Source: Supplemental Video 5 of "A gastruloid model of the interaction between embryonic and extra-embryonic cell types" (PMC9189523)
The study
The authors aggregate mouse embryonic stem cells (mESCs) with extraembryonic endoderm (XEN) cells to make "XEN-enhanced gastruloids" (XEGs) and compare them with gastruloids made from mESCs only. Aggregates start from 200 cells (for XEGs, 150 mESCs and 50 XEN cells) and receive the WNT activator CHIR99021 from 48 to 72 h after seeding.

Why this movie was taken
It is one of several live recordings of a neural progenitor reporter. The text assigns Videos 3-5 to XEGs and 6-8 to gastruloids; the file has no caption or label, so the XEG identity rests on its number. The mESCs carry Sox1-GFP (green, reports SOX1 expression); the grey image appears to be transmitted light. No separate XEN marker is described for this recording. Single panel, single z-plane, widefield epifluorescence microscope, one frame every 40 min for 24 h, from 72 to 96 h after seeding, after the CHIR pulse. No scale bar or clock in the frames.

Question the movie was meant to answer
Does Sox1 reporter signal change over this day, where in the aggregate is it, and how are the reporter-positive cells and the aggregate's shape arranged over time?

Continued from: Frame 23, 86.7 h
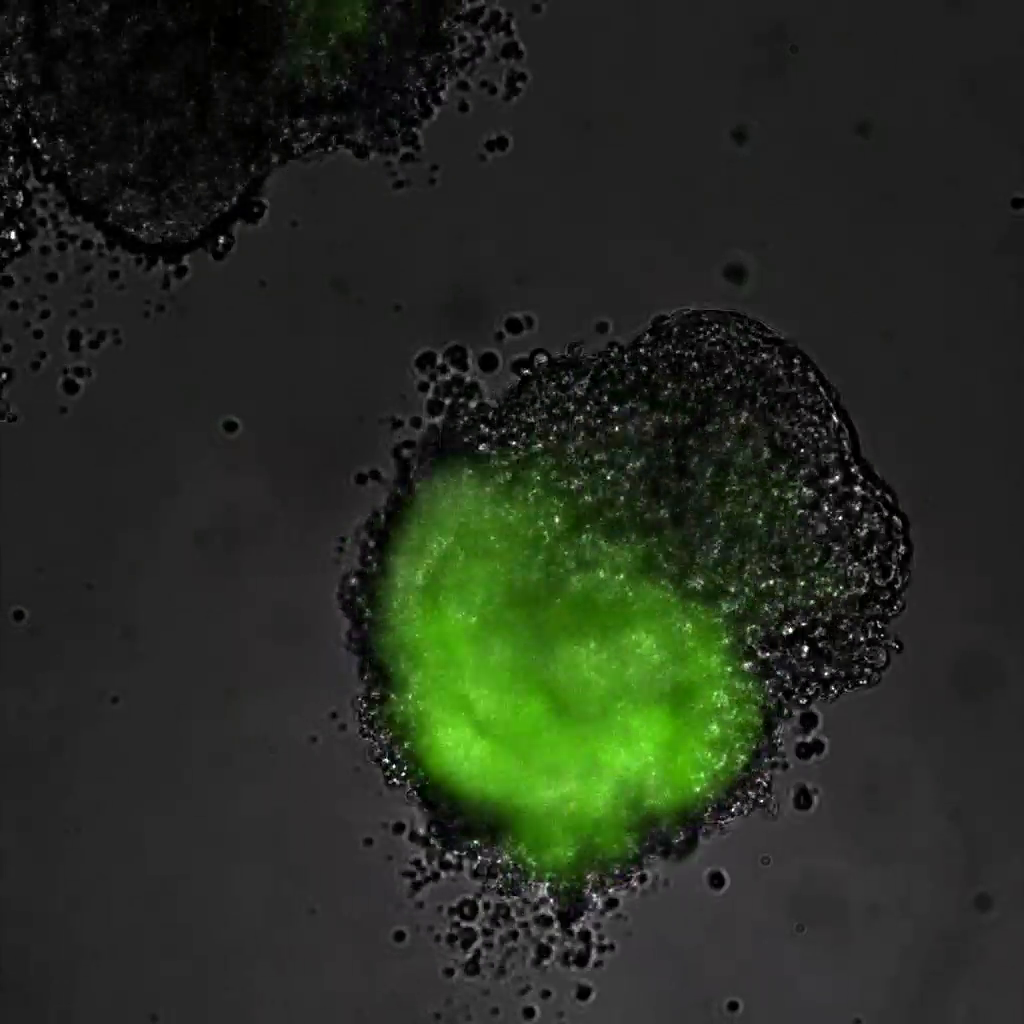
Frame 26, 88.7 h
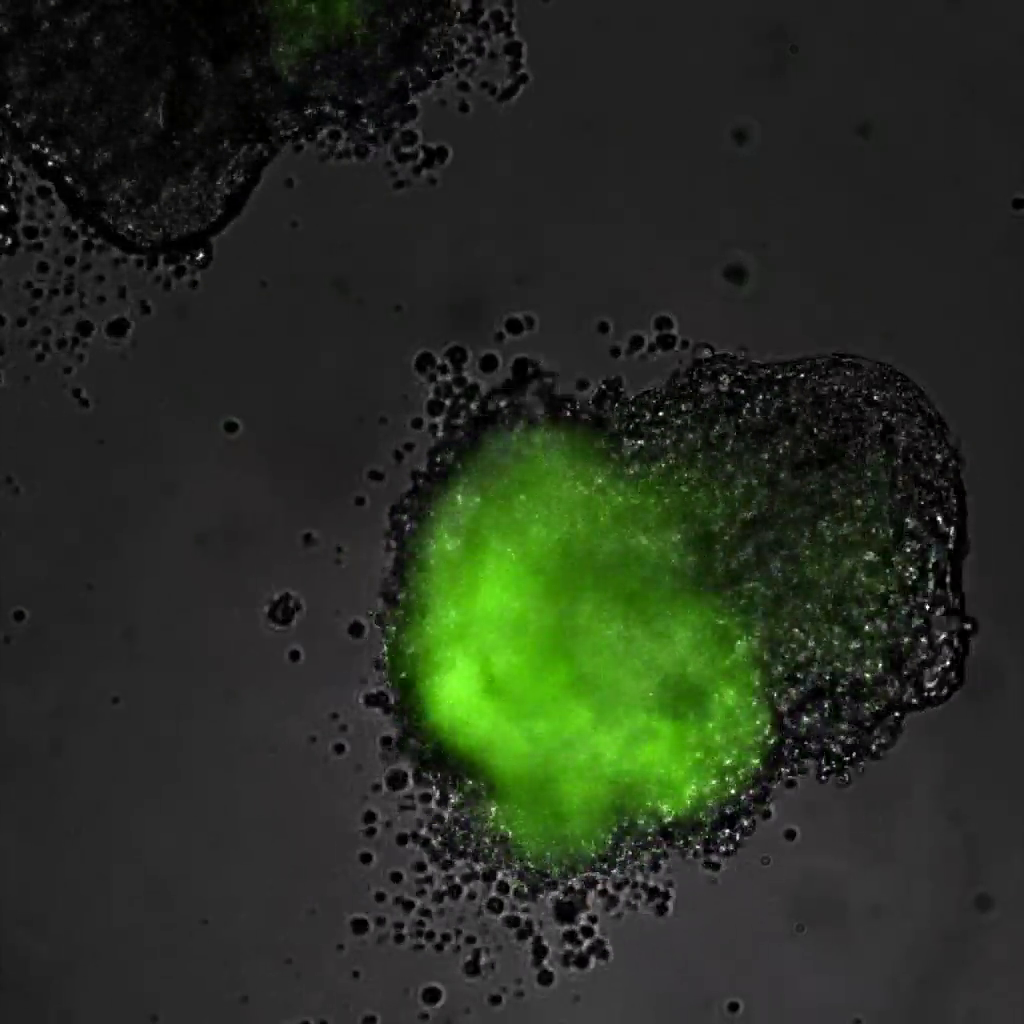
The formerly weak flank of the Sox1-positive tissue now outshines the original domain, by about 20%, as total reporter rises a further 14%. The original side barely changes, so the gain is regional: probably stronger Sox1 expression or GFP accumulation along the outer flank, or tissue stacking more thickly there. The bright band becomes one-sided rather than fading, with the steepest contrast against the interior on the flank away from the negative pole. A small, round dim spot near the front with negative tissue sharpens gradually and moves with the tissue. It could be a cavity, a pocket of negative cells or overlying material.

The aggregate keeps pivoting, with the reporter-negative pole swinging steadily around a nearly fixed Sox1-positive tip. The neural tissue rotates with it by about 14 degrees, so much of this is whole-body rotation. The pole's axis swings further, so the tissue may also be bending between its ends, or rolling out of plane. The pole projects farther sideways, but overall length changes little, so axial elongation is not established. One flank notch becomes shallower while the opposite flank dips, as either process would produce. Faint signal in the negative pole makes the front less crisp and no longer falls off steadily away from the neural tissue, which scattered light alone fits poorly, but mixing or new Sox1 expression is unproven.

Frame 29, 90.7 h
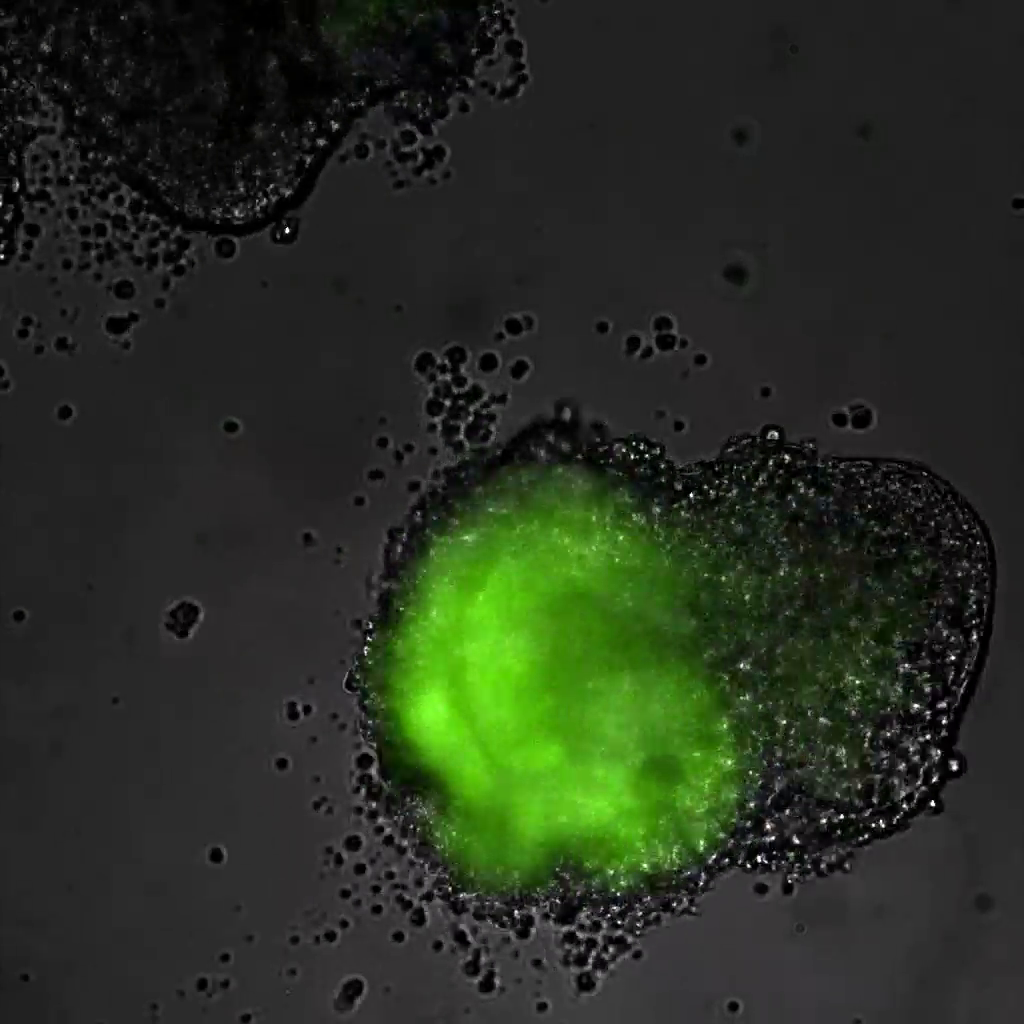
The whole aggregate keeps turning the same way, and the Sox1-positive end now turns with it. The negative pole and the round dim spot move around together while the former tip shifts toward the opposite side, so rigid rotation with drift explains more than the bending I raised earlier. The tip broadens into a blunt, two-lobed end around a persistent notch, so its earlier point was not a lasting axial outgrowth. The outline lengthens only slightly.

Inside the neural tissue, a curved line sharpens and extends progressively, separating a bright outer strip from the interior beside a deepening dip in the flank. A fold or cleft in a cohesive neural layer would produce this, perhaps the crease seen before, though rotation may simply bring it into focus. The dim spot survives the turning, which favours a real cavity or negative pocket embedded in the tissue.

The Sox1 domain neither grows clearly nor spreads into the negative pole, whose smooth edge extends. A group of rounded cells stays behind as the flank moves away, showing they were only loosely attached.

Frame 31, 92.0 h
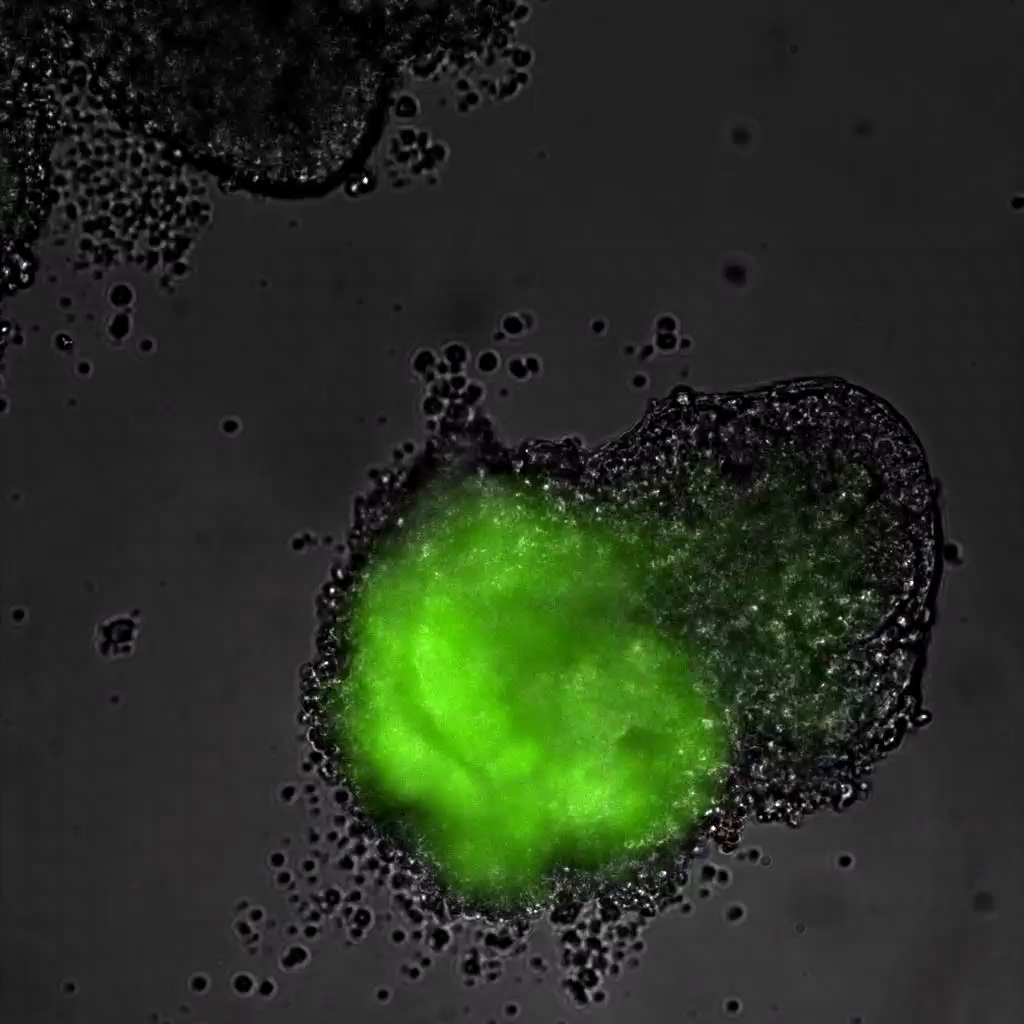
The aggregate reverses its turning: it is nearly still until 91.3 h, then swings back by about 15 degrees in 40 minutes, while a sharper waist comes to separate its Sox1-positive and negative tissues. The negative pole and the fold line in the neural tissue rotate together, so this is mostly whole-body rotation, and a sudden reversal points to a push from the medium or the well rather than to directed tissue movement. One flank also dips more deeply where the two tissues meet. Tension along a boundary between poorly mixing populations could draw it in, but a newly exposed profile could too. Length changes little, and Sox1 reporter in the neural domain is nearly level.

The fold line persists through the turn, which strengthens the case for a real crease or cleft, though not a lumen. The dim spot fades at 91.3 h, then returns wider and irregular after turning with the tissue. It is therefore probably part of the neural tissue, either a gap or a pocket of negative cells, whose appearance depends on focus. A dimmer wedge now reaches inward from the front with the negative tissue, perhaps from thinner neural tissue or lower expression there. Faint signal in the negative pole is slightly stronger and peaks again inside the pole after dipping near the front. Light scattered from the neural tissue should decline with distance, so it does not explain this by itself; weak Sox1 expression or autofluorescence of thick tissue could.

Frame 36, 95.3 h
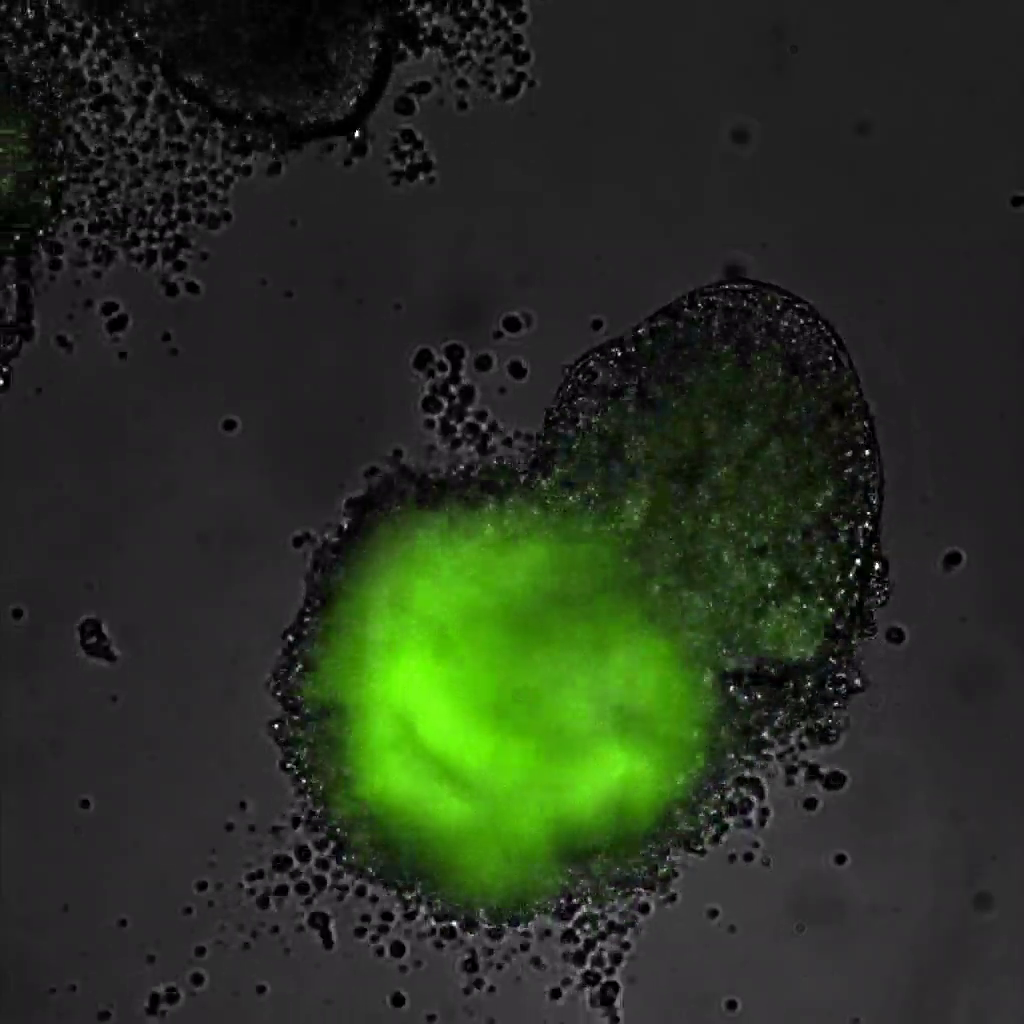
The Sox1-positive tissue brightens again while the negative pole becomes a longer, narrower, smooth-edged lobe. The neural domain keeps about the same area, but its reporter rises by roughly a tenth, so the gain now comes from signal per area, through expression, GFP accumulation or thicker tissue, rather than from spread. Pole and neural tissue turn together by about 16 degrees, most of it before 92.7 h, so the swing of the lobe is again largely whole-body rotation and does not require bending at the waist. Indentations on both flanks now mark the junction, and overall length increases modestly after the turning has nearly stopped. Growth or cell rearrangement in the lobe, with tension where the two tissues meet, could produce this shape, though a changing profile may contribute.

The neural tissue shows a clearer bright arc around a dimmer interior that opens toward the negative tissue. A folded, cup-like neural layer would fit, as would uneven thickness or expression. The dim spot fades to near the background texture by about 94 h, which weakens the cavity idea, especially as fine detail here also blurs with focus. The lobe's faint signal strengthens slightly and does not decline away from the neural tissue. It remains far weaker than the neural domain, so new Sox1 expression there is possible but unproven.

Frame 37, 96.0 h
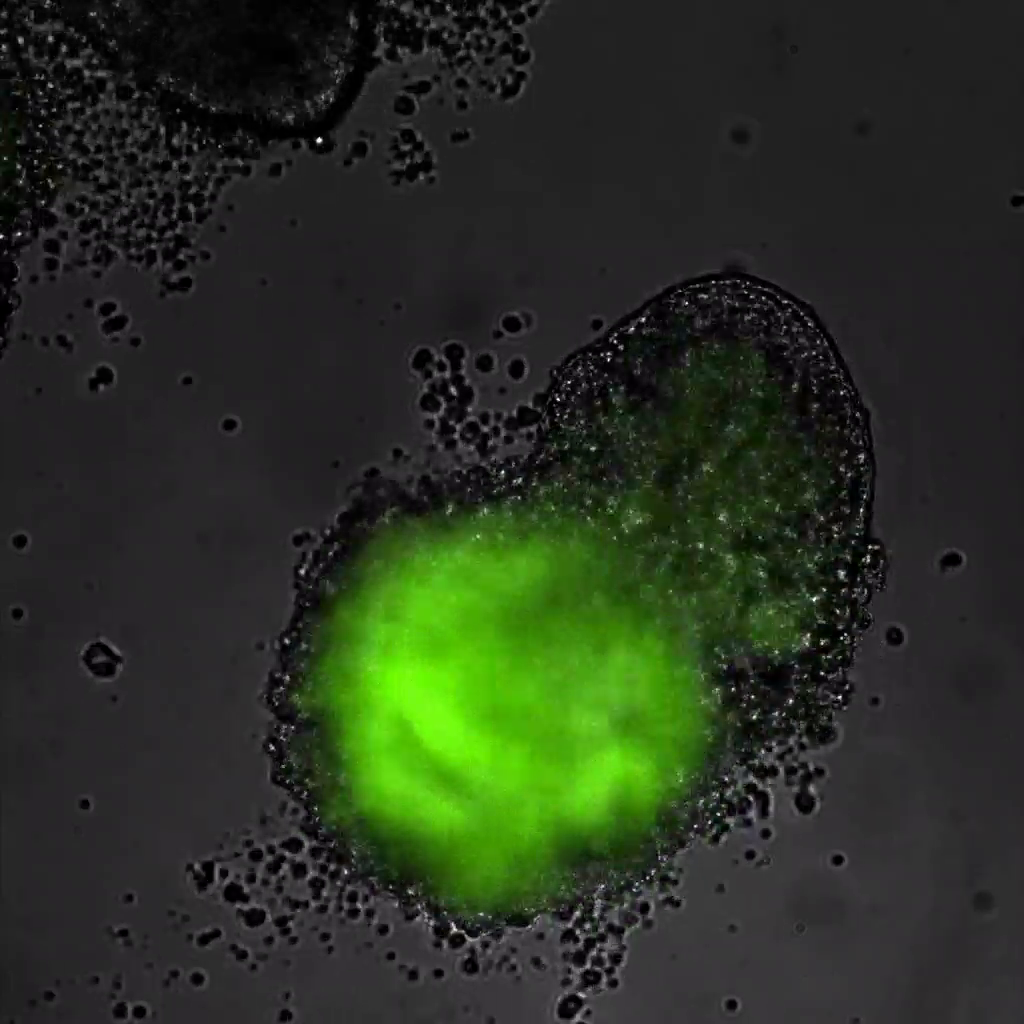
The aggregate ends the day nearly unchanged over this last interval, as a two-part body: a rounded Sox1-positive domain joined at a waist to a smooth-edged lobe with little reporter. The neural tissue keeps its area, bright arc and fold line, so this arrangement is stable over 40 minutes, though a cup or lumen remains unproven. The lobe narrows and leans very slightly, too little to count as elongation.

The lobe's faint signal sits clearly in its core, leaving an almost signal-free rim around the tip, and a small patch near the flank notch persists. Across the core the signal stays nearly level with distance from the neural domain, which scatter alone would not produce; weak Sox1 expression or autofluorescence of thicker tissue are possible. The rim could be a distinct surface layer, perhaps epithelial or XEN-derived, or simply thinner tissue.

Across the day, total Sox1 reporter more than doubled. The tissue carrying it became continuous, its brightest side shifted to the flank that began weak, and it stayed at one end, consistent with cohesive, poorly mixing populations.

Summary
The aggregate contains ES-derived cells that have switched on Sox1, a neural progenitor gene, and other cells that have not. Already at 72 h, after the CHIR pulse, reporter is concentrated in one off-centre domain with a weaker patch across from it. Until about 80 h the domain widens, mostly after 78 h, but total reporter hardly changes. From then on reporter climbs steadily: the weaker side joins the domain by about 84 h, equals the original side by 86.7 h and is about 20% brighter from 88.7 h. Rising expression or GFP accumulation plus proliferation probably drive this. The body turns one way until 78.7 h, back until 91.3 h and then forward again, so some apparent rearrangement is a changed view. From about 83 h a fold-like line comes and goes within the neural tissue, and from 86 h a bright arc, both clearest after 90 h. The largely negative pole becomes a smooth-edged lobe, and by 95 h a waist separates the two tissues. The body ends about 40% longer and half as large again in outline. The persistent boundary suggests cohesive populations that mix little, perhaps through differential adhesion. Rounded cells, probably shed or dying, accumulate outside.

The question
Partly answered. Sox1 reporter becomes more extensive, brighter and more continuous. Total signal more than doubles. The area roughly doubles by 84.7 h and grows more slowly after that, whereas most of the brightening comes later (compare 80.0, 84.7, 90.7 and 96.0 h). Signal remains concentrated at one end, with its brightest side switching to the flank that began weak. By 96.0 h the aggregate is a rounded Sox1-positive domain joined at a clear waist to a lobe. Turning, widefield blur and a single plane prevent separating new expression from proliferation, GFP persistence or thickness, and leave a lumen unproven. The neighbour's visible signal fades instead, partly through movement. In the paper's three recordings assigned to gastruloids, a smaller Sox1 cap sits at one end from 72 h; in one of them the signal stays at a similar level for most of the day. With no XEN marker and so few aggregates, identified only by file number, XEN influence cannot be judged.

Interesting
1. The Sox1 domain shows a curved line and bright arc around a dimmer interior (90.7, 96.0 h). The neural cells could be forming a folded or cup-shaped epithelium. Another recording assigned to XEGs also ends with a slit-like dark line in Sox1-positive tissue. Confidence is low to moderate. Light-sheet imaging with F-actin, ZO-1, N-cadherin and laminin staining would test this.

2. The opposite lobe gains faint signal in its core from about 88 h, leaving an almost signal-free, smooth rim (96.0 h). The signal does not fall with distance from the neural tissue, so scatter alone is unlikely, and two of the gastruloid recordings show no comparable core signal. Weak Sox1 expression is plausible, autofluorescence not excluded; the rim could be an epithelial or XEN-derived layer, or thinner tissue. Labelled XEN cells, SOX1, Brachyury and E-cadherin staining, and reporter-free controls would separate these.

3. Rounded cells gather mainly around the neural end and waist, while the lobe tip stays comparatively clean (90.7, 96.0 h). Cell loss may be regional, or loose cells may simply collect where the body moves least. Similar cells surround the gastruloids, so this is not specific to aggregates with XEN cells. Confidence in selective loss is low. Live caspase and membrane-integrity dyes with lineage-labelled ES and XEN cells would show who is lost, and whether alive.

